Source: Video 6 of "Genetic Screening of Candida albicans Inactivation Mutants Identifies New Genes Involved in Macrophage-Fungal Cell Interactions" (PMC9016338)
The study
The authors mix mutants of the fungus Candida albicans with cultured macrophages and film them live, to look for fungal genes that affect how macrophages recognise and engulf the fungus.

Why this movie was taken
It is the assay in which one deletion mutant, Δ/Δopy1, is incubated with macrophages on its own, without wild-type fungus in the same well. A separate movie shows the wild type (RFP-tagged) for comparison. The macrophages are the mouse line RAW 264.7. The mutant carries GFP (green to yellow-green here), which marks the fungal cells; macrophages are unlabelled and seen in transmitted light. The caption wording is shared by several movies and also mentions kre1 and WT-RFP; the reddish tint of the background is not explained. Single panel, 40X objective, 37 °C and 5% CO2. The recording covers 4 h; 49 frames fit the 5 min interval given for the screen. No clock or scale bar is visible in the frames supplied.

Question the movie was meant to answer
When, and how much, do macrophages take up opy1 mutant cells over 4 h, and what do the fungal cells and macrophages do meanwhile?

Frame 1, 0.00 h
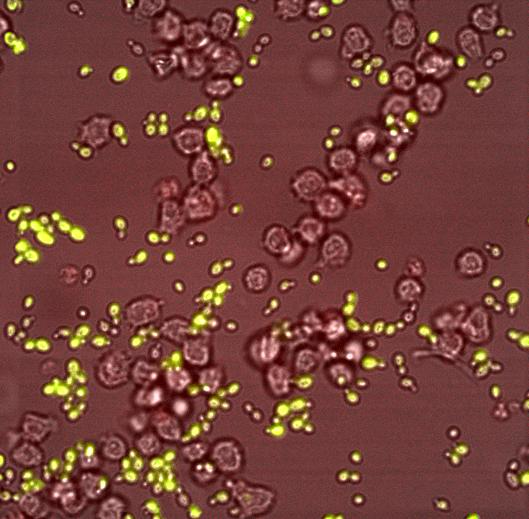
Two cell types share this well: RAW 264.7 macrophages and Candida albicans lacking both OPY1 copies, marked by GFP. Macrophages normally recognise Candida wall mannans and β-glucans through receptors such as Dectin-1, then push actin-driven membrane around the bound cell and enclose it in a phagosome that acidifies and fuses with lysosomes. The fungus can counter this: at 37 °C in medium with serum, Candida usually switches from budding yeast to hyphae, which are harder to engulf and can pierce the host cell. In baker's yeast, Opy1 binds the membrane lipid PI(4,5)P2 and modulates its synthesis; a related role here, perhaps altering the wall that macrophages sense, is only a guess. The assay asks whether losing it changes uptake.

At the start, the mutant is in yeast form: ovoid cells, many carrying buds, lie singly, in pairs or in small clusters, with no clear germ tubes. One thin, GFP-poor filament beside a macrophage group at right is the exception; it could be a hypha or a macrophage process. GFP content varies widely, and some yeasts are almost dark, so GFP alone would undercount them. Most macrophages are rounded and grouped, while a few have spread, with irregular edges. Most fungi remain free between them. Some touch or overlap macrophages, but a single focal plane cannot separate attachment from early engulfment. One macrophage in the top group already contains a bright, elongated, GFP-poor body, possibly fungus taken up before filming began.

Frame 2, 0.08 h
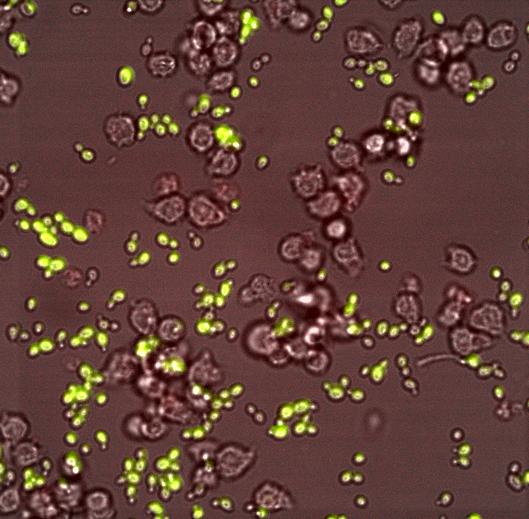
The macrophages are doing the moving, and the fungus is largely staying put. Within five minutes several RAW cells change from round to pointed or irregular, as expected when actin-driven protrusions explore the surroundings. One isolated macrophage at the upper left crosses most of its own diameter toward a small group of yeasts. A yeast that touched its leading side now appears just ahead of it, so it was probably pushed along, while another beside its trailing edge is left behind. Contact alone therefore does not guarantee capture.

In the crowded group at lower left, macrophages have closed in around GFP-bright yeasts, and one clump now overlaps a cell body. This may be early engulfment, but cells lying above one another would look the same.

Free yeasts remain budded, without obvious new germ tubes. The thin filament beside the macrophages at right stays in place, one end now close to a GFP-bright yeast, so a hypha and a macrophage process both remain possible.

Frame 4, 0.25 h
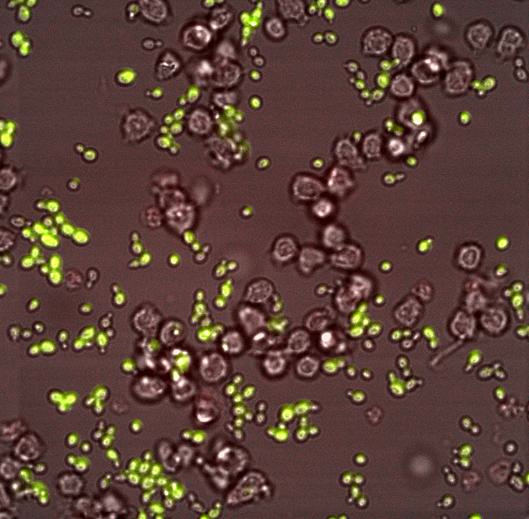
The macrophages are repositioning yeasts as well as contacting them, and only a few contacts now look like uptake. In the upper right group, a GFP-bright yeast stays within one macrophage's outline as that cell changes shape, which fits engulfment better than chance overlap, though one plane cannot prove it. In contrast, the roaming macrophage at upper left drives into its row of yeasts, which end up bunched against a neighbouring macrophage, still outside both.

The central pile of macrophages loosens into separate, rounder cells, as expected if their contacts are brief and actin-driven. GFP-bright clumps in the left-hand group and beside the upper macrophages shrink or blur. The yeasts were probably covered, broken up or moved out of focus; digestion within ten minutes is unlikely.

The filament swings away from the yeast it seemed to join, and one end now meets a macrophage. It may be a captured hypha, but a macrophage process remains possible. Free yeasts still show no clear germ tubes.

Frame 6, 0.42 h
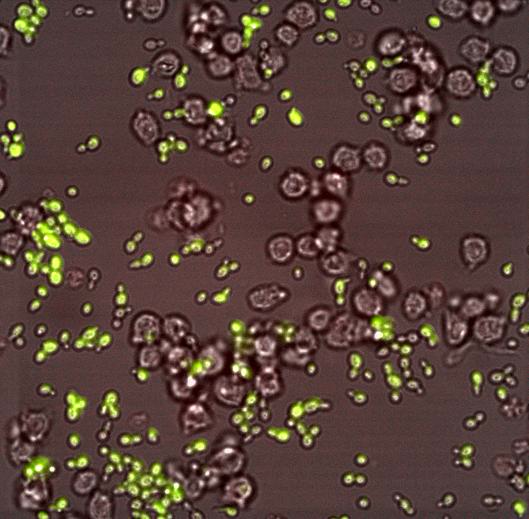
The macrophages are now gathering yeasts into packed contact zones, which comes before any uptake of whole groups. In the central cluster, scattered budded yeasts are first drawn into a compact ball, then strung out between macrophages as those cells merge into a crowded band. Actin-driven pulling on wall-bound yeasts would produce this, although passive pushing by crawling cells could contribute. Beside the upper macrophages, the clump that had blurred is compact and bright again, so its yeasts had been rearranged or out of focus, not digested.

At the left edge, a macrophage reaches the large yeast aggregate and covers its rim but leaves most of it in place. The likely engulfed yeast at upper right now lies under several overlapping macrophages, so its location is less certain.

The GFP-poor filament bends into a curve beneath its macrophages. Such flexibility makes a hypha less likely than I suggested, though macrophages can fold hyphae. A few free yeasts have short points, either buds or starting germ tubes.

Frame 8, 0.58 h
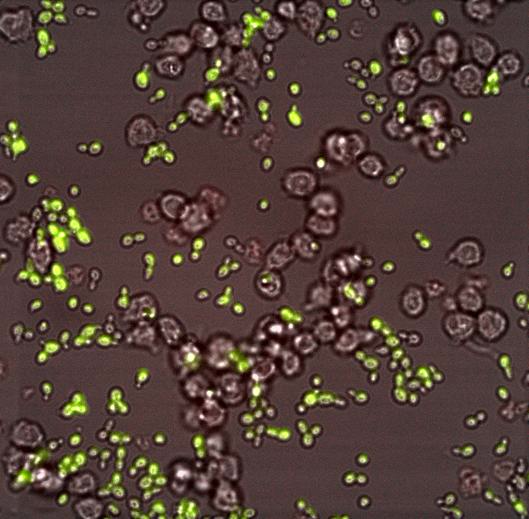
The first convincing uptake is now happening one yeast at a time, while the gathered groups mostly escape. In the left-hand group, a macrophage with a GFP spot at its lower edge at 0.42 h changes shape over the next ten minutes and keeps the spot inside its outline, which fits a yeast in a phagosome. In the middle of the field, an elongated macrophage rounds up with a compact GFP spot inside, and keeps it too. Nearby, a macrophage extends a point onto a budded yeast, and five minutes later that yeast lies within a macrophage's outline. It has hardly moved, however, so the macrophage may simply have slid over it; this case is contact or overlap until the pair moves with the cell.

By contrast, the compact ball right of the central band unravels into a chain and then scattered free yeasts as macrophages move off. Gathering therefore need not lead to engulfment; binding may be weak, or the clump too large to enclose. The left-edge aggregate also largely survives.

GFP persists in the apparently engulfed yeasts, so there is no sign of killing yet. Free fungi remain mostly budded, with a few short, possibly germ-tube projections.

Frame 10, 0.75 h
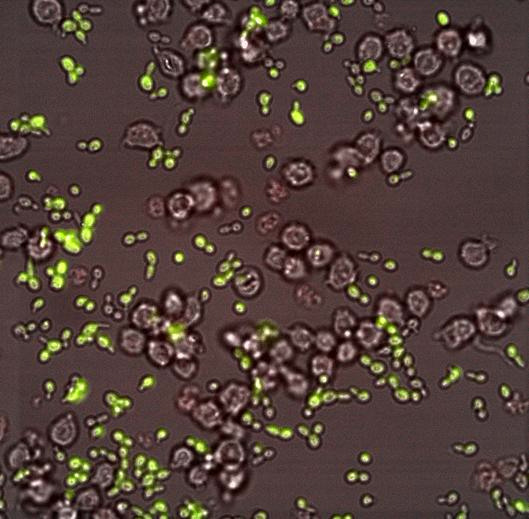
Macrophages now converge on one group of yeasts while germ-tube formation becomes clearer outside them. The left end of the central band breaks away and reforms as a rosette of about seven or eight macrophages around a GFP-bright clump. Mutual attraction to a shared target or pulling on bound yeasts could produce this; the clump is blurred and lies between cells, so it is gathered, not demonstrably engulfed. One rosette member is the macrophage already carrying GFP at 0.58 h, and it keeps its load.

The mid-field macrophage that rounded up around GFP now contains elongated, sharply outlined bodies with only faint GFP. Their outlines strengthen the case for internalised fungus. The dimming may reflect rotation, a focus change or GFP quenching in an acidifying phagosome; it does not establish killing. The spindle-shaped macrophage near the top still holds the GFP-poor body it had at the start. The budded yeast that a macrophage seemed to cover at 0.58 h, in contrast, lies free at the same spot once the cells move off: it was overlapped, not engulfed.

Left of the rosette, a free yeast carries a thin projection, probably a germ tube, and its neighbour has a short point. Most free yeasts remain budded, so the switch to hyphae is only beginning and is uneven.

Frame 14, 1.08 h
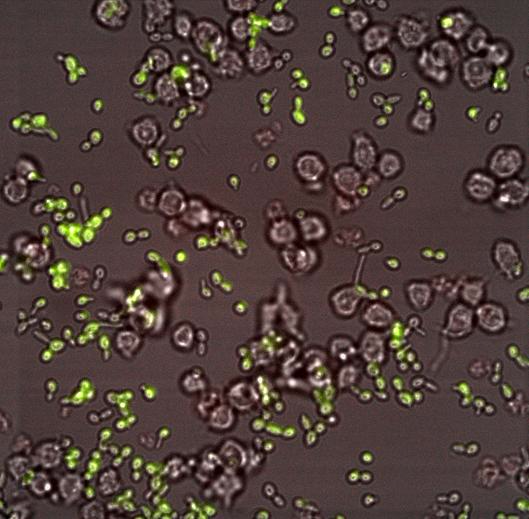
Macrophages now internalise small groups as well as single yeasts, and one starts on a germ tube from its tip. At the upper left margin, a macrophage crosses a cluster of about five yeasts; within ten minutes the cluster is covered, and the cell then moves on, leaving none behind and carrying several GFP spots. Movement with the cell favours engulfment over chance overlap. The macrophage near the top with the GFP-poor body rounds up and meets the tip of a neighbouring yeast's germ tube at about 1.00 h; by 1.08 h the tip lies inside its outline and the GFP-bright yeast outside, as if membrane were advancing along the tube. At upper right, one more macrophage now holds GFP where a yeast had lain. The mid-field macrophage carries its elongated bodies along, supporting uptake.

My remark that groups mostly escape was too broad; size probably matters, since the large left-edge aggregate persists. The rosette tightens and shifts leftward, shedding a cell, while central macrophages stretch over a bright clump, probably by actin-driven protrusion, without clear enclosure.

More free yeasts bear longer germ tubes. A long filament linking a yeast pair to a macrophage appeared within five minutes, too fast for hyphal growth; it may be a membrane tether or a hypha moved into view.

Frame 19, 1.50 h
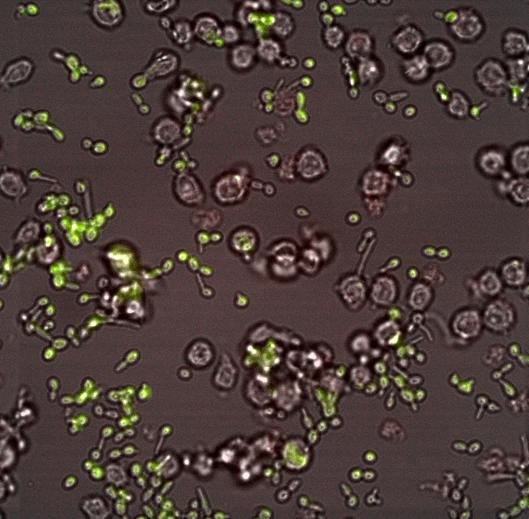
Macrophages now take up whole rows of yeasts, and one uptake can be followed from contact to apparent enclosure. Below the central cluster, a macrophage stretches until its tip touches a short row of GFP-bright yeasts, draws over it from that end, then rounds up with a broad GFP mass inside and moves to the lower group. This takes about 20 minutes, consistent with actin-driven membrane zipping along bound walls. Another mid-field macrophage rounds up beside a clump and leaves carrying GFP.

The tip-first attempt near the top stalls halfway: the macrophage becomes pear-shaped with the germ tube inside its narrow end, but the yeast stays outside from 1.08 to 1.50 h. In the central cluster, a thin macrophage arches over the bright clump and then draws in against it, a probable attempt to enclose a large target. The rosette compacts, and GFP now fills one rounded cell, probably by uptake.

Many free yeasts now bear distinct germ tubes, so hyphal growth is competing with capture; the large left aggregate remains outside. The yeast pair beside the straight filament noted at 1.08 h disappears under the macrophage by 1.42 h, with faint GFP inside the cell, while the filament still projects and moves with it. The filament is therefore more likely a hypha than a membrane tether.

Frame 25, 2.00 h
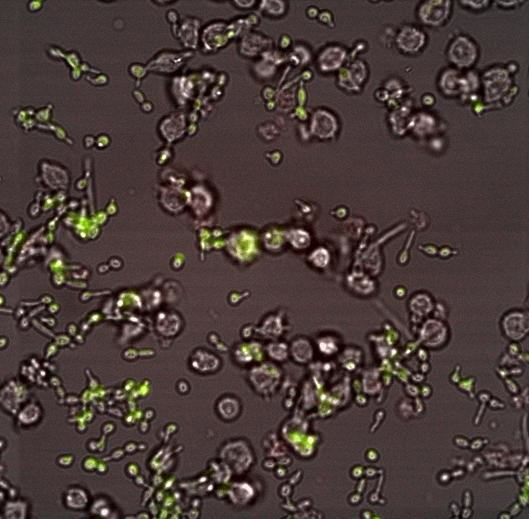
Uptake of a large load does not stop a macrophage from hunting. The GFP-filled cell noted in the rosette breaks away and crawls more than three of its own diameters to a chain of free yeasts in mid-field, carrying its signal along, which strengthens the case for engulfment. Some yeasts are now bunched against it. On the way it touches a single yeast but leaves it behind, and that yeast extends a clear germ tube by the end, so a missed contact gives the fungus time to switch form.

The arching macrophage in the central cluster failed to enclose the whole clump: yeasts slip out along its edge, then GFP ends up within one rounded cell, probably a partial uptake, with a few left outside.

At right, the long filament is now clearly a hypha. A macrophage has stretched along it with a rounded yeast end inside its own outline, while the growing end projects well beyond the cell, so enclosure is incomplete. The macrophage near the top is likewise still stuck on its germ tube, with the yeast outside. Many free yeasts also look dimmer, so the GFP fading I noted inside macrophages need not reflect phagosome acidification.

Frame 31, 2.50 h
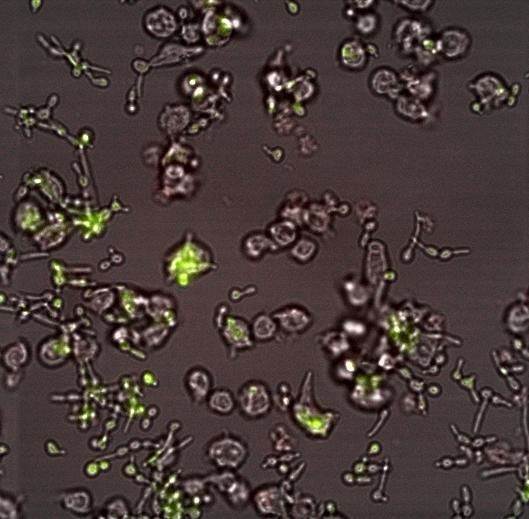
The loaded hunter in mid-field now finishes its second meal. It holds the yeast chain at its edge for about 15 minutes, then in a single five-minute step cell and chain become one GFP-filled outline, with a germ tube still protruding. It then moves onto a neighbouring free yeast. Its outline is now spiky, either from its own protrusions or from germ tubes pushing at the membrane; I see no rupture.

At right, a macrophage swings a whole hypha round. Between 2.00 and 2.25 h the projecting end turns through well over a quarter turn, from pointing away from the crowded cluster to pointing into it, with the yeast end inside the cell; growth could not do this, so the macrophage is applying force. It ends as a narrow sleeve with the filament emerging from one end. This resembles a stalled, incomplete phagosome, because a hypha longer than the cell is hard to close around.

The central cluster breaks up. Several macrophages carry GFP away while others pile onto the yeasts to their right, probably sharing a target. Macrophages at the left edge now hold GFP too, so that aggregate is being nibbled. Free clusters bristle with longer germ tubes, making later uptake harder.

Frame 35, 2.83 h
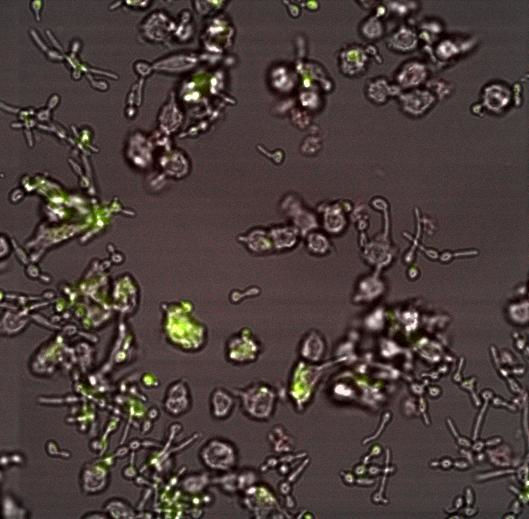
Macrophages can now lose ground on long hyphae. At right, the sleeve-like macrophage first stretches with a rounded yeast end inside its outline. By the next frame the yeast and some hypha protrude, and the macrophage then rounds up midway along the filament, with a second macrophage near the other end. The yeast end shifts too fast for growth, so the filament probably slid as the macrophage contracted, turning the stalled phagosome I proposed into a partial release.

The mid-field hunter keeps its load, but carries the neighbouring yeast on its edge for 20 minutes without clear enclosure, perhaps because it is nearing capacity. Its spikes recede, so they probably included retractable protrusions. A smaller GFP-containing macrophage nearby rounds up with fungal bodies projecting from it.

Macrophages still advance at left: several stretch along the large aggregate and others cover neighbouring budded filaments. Many free hyphae lengthen, but one isolated mid-field germ tube barely changes, so growth remains uneven.

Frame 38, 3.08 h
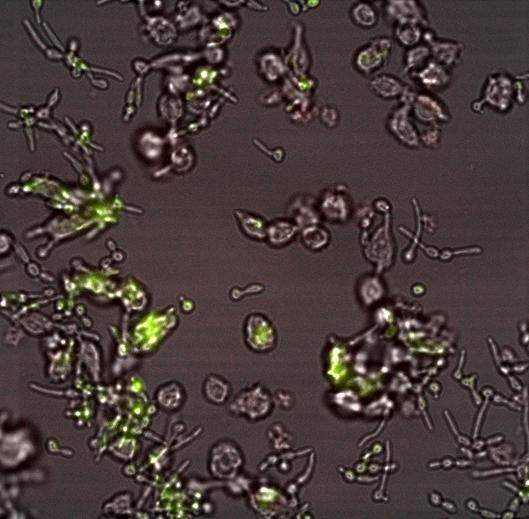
Capture is reversible until the macrophage closes its membrane, and both outcomes appear here. The mid-field hunter still carries its neighbouring yeast on its edge at 3.00 h, then elongates and crawls toward the left-hand group, leaving that yeast free. Its adhesion evidently gave way without engulfment; a full cell short of spare membrane remains a guess. The smaller macrophage nearby does the reverse: fungal bodies that projected from it lie within a smooth outline by 2.92 h, and it then crawls off with its GFP load, trailing a thin tail, so it probably completed closure.

At right, the macrophage on the long hypha stretches back along the filament almost to the yeast end. The partial release I described was therefore temporary, and the cell probably cycles between contraction and actin-driven spreading. Below it, a GFP-loaded macrophage joins the crowded cluster, which opens into a ring; its contents cannot be assigned to individual cells.

Some free hyphae at upper left lengthen, while the isolated mid-field germ tubes extend only slightly.

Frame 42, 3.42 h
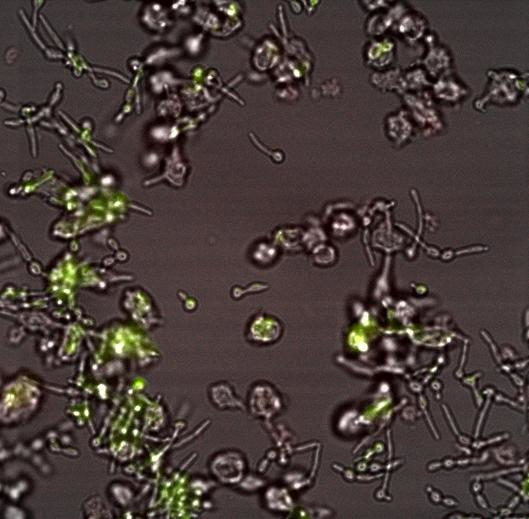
Loaded macrophages are now pulling the lower right cluster apart, while the hyphae they could not enclose stay behind. The ring breaks at its lower edge around 3.25 h. One GFP-filled macrophage moves up against the remaining cells, and a separate GFP load moves away below with one or two macrophages, so at least two loads can now be told apart. Between them a hypha lies exposed. The lower load has become a straight streak, perhaps a filament held inside or against a macrophage.

The macrophage on the long hypha stays joined to the cluster: the rounded cell below it is drawn into a narrow neck, which suggests adhesion under tension.

In the mid-field row, GFP in the pointed end cell later lies in its neighbour. The cells may have swapped places or passed fungus across; five-minute sampling cannot decide. The lone loaded macrophage nearby mostly stays put, its GFP retained. The hunter presses into the left-hand hyphal group and spreads.

The yeast it released now germinates: its short projection lengthens steadily, so contact with a macrophage for more than half an hour did not kill it. The other isolated mid-field tubes also grow, each by about two-thirds to one yeast diameter in 20 minutes.

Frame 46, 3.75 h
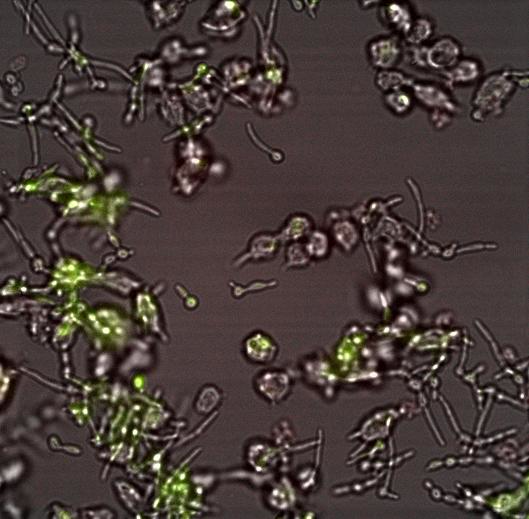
The loaded macrophages regroup around the hypha they had left exposed, so the pulling apart I described at 3.42 h was temporary. The lower load divides: by 3.50 h most of its GFP appears as spots in a rounded macrophage, while a dimmer streak stays where the load lay. The rounded cell then closes on the upper load, and by 3.75 h their GFP forms one mass stretched along the hypha. This fits adhesion to a shared target; joint enclosure or fusion is not demonstrated. Around the remaining streak another macrophage spreads and becomes spindle-shaped, with filaments still projecting from it.

The neck to the upper macrophage thins, then between 3.67 and 3.75 h gives way to rounded, out-of-focus bodies. It probably contracted or detached, though blebbing is possible. The hunter among the left-hand hyphae also loses its sharp outline as its GFP spreads and blurs, so its fate is uncertain.

In the mid-field row, GFP now lies in both the pointed cell and its neighbour, which weakens my transfer idea: each may have held fungus all along, with focus hiding one. The lone loaded macrophage drifts, GFP retained. Isolated germ tubes keep growing, by about half to one yeast diameter, and one yeast starts a second tube.

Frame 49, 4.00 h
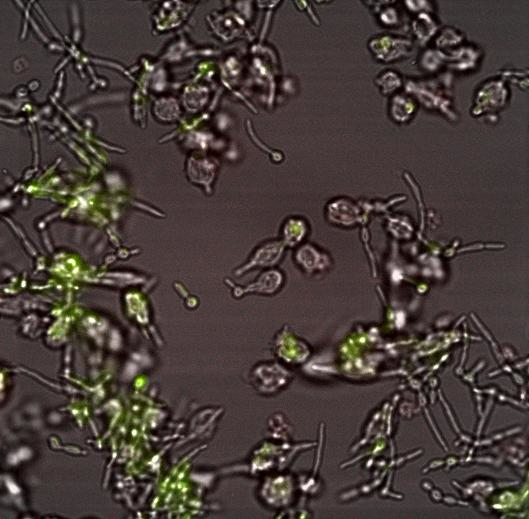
A macrophage can still hunt at 4 h, and it begins engulfing a germ tube from its tip, as another began to do at 1.08 h. One cell of the mid-field row extends pointed processes toward the isolated germ tube, leaves its neighbours and touches the tip at 3.92 h. By 4.00 h it is pear-shaped over much of the tube, tapering toward the yeast, which remains outside with a second short tube. Actin-driven membrane probably advances along the bound wall; closure is not shown. Another macrophage of the row settles against the branched hyphae to the right.

In the pointed cell, GFP shifts toward its loaded neighbour, then almost disappears. Transfer is possible again, but focus could explain it. The lone loaded macrophage keeps its GFP while putting out spikes and moving toward the large hypha-bound mass. Where the hunter lay, only out-of-focus bodies and patchy GFP remain; loss of focus, spreading or rupture could each explain that.

The film ends with many loaded macrophages, no demonstrable rupture and extensive uncaptured hyphae. Without the wild type here, none of this can be attributed to losing OPY1.

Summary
RAW 264.7 macrophages and opy1 mutant Candida race each other: actin-driven membrane must close around each fungus before hyphal growth makes it too long. At 0 h the fungi were budded yeasts, mostly free. Over the first half hour, macrophages crawled, pushed yeasts and gathered them without clearly engulfing many. Convincing single uptakes appeared by 0.58 h, a small group by 1.08 h and a short row by 1.50 h. From 2.00 to 2.50 h a loaded macrophage travelled to a second group and apparently enclosed it.

Germ tubes, doubtful at 0.42 h, were clearer by 0.75 h and widespread by 1.50 h. Incomplete captures began early: from 1.08 h one macrophage held a germ tube tip-first while its yeast stayed outside for at least another hour. Another macrophage turned a long hypha through well over a quarter turn after 2.00 h, sleeved it, partly slid off and spread again. Near 3 h one macrophage released an attached yeast, which then germinated, while another probably completed closure. By 4.00 h, loaded macrophages, mixed masses and extensive free hyphae coexisted. Killing and macrophage rupture were not demonstrated.

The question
Partly answered. Macrophages take up opy1 cells: likely uptake begins by about 0.5-0.6 h (possible cases earlier), extends to groups between 1 and 2.5 h, and attempts continue to 4 h. The 0.58, 1.50 and 3.08 h frames show GFP within macrophage outlines; the 4.00 h frame shows retained loads and many uncaptured hyphae. Meanwhile, the fungus changes from yeast to hyphae, and macrophages migrate, cluster and stretch along filaments. The amount remains uncertain: cells enter and leave the field, GFP-poor fungi are easily missed, and one plane cannot prove enclosure. In the study's separate wild-type film, a rough eye count at 2.00 h finds about 25 visibly loaded macrophages against about 10 here. That film starts with fewer fluorescent fungal cells (about 85, against 140-150 here), and its RFP does not fade as this GFP does, so the contrast suggests weaker uptake of the mutant but does not assign it to OPY1.

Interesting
1. GFP dims mainly in fungi that germinate. Two isolated yeasts lost most of their signal as their tubes emerged, while one that barely changed shape stayed bright to 4 h. Uniform bleaching therefore cannot explain it alone; dilution or lower reporter expression during hyphal growth fits better. Confidence is moderate, because few cells were followed. Test with a second constitutive reporter, a wall dye and fungus-only wells.

2. A yeast can survive prolonged macrophage contact. The one carried on the hunter's edge for over half an hour was dropped near 3.08 h and grew a tube by 4.00 h at a pace close to its isolated neighbours. Those neighbours germinated late rather than stalling: two roughly doubled in length, measured from yeast centre to tip, from 2.83 to 3.92 h. I am confident of the growth, not of why germination was late. Test by tracking germination time against contact and neighbour distance.

3. Tip-first capture did not guarantee closure: one macrophage stayed stuck on a germ tube for over an hour, and another began the same way at 4.00 h. In other work, end-on contact speeds engulfment and hyphae above 20 µm are hard to take up [PMC3305454]. Continued growth of the tube inside the sleeve may explain the stall; that is a guess. Test with actin and membrane reporters, 3D imaging and staining of fungus left outside.

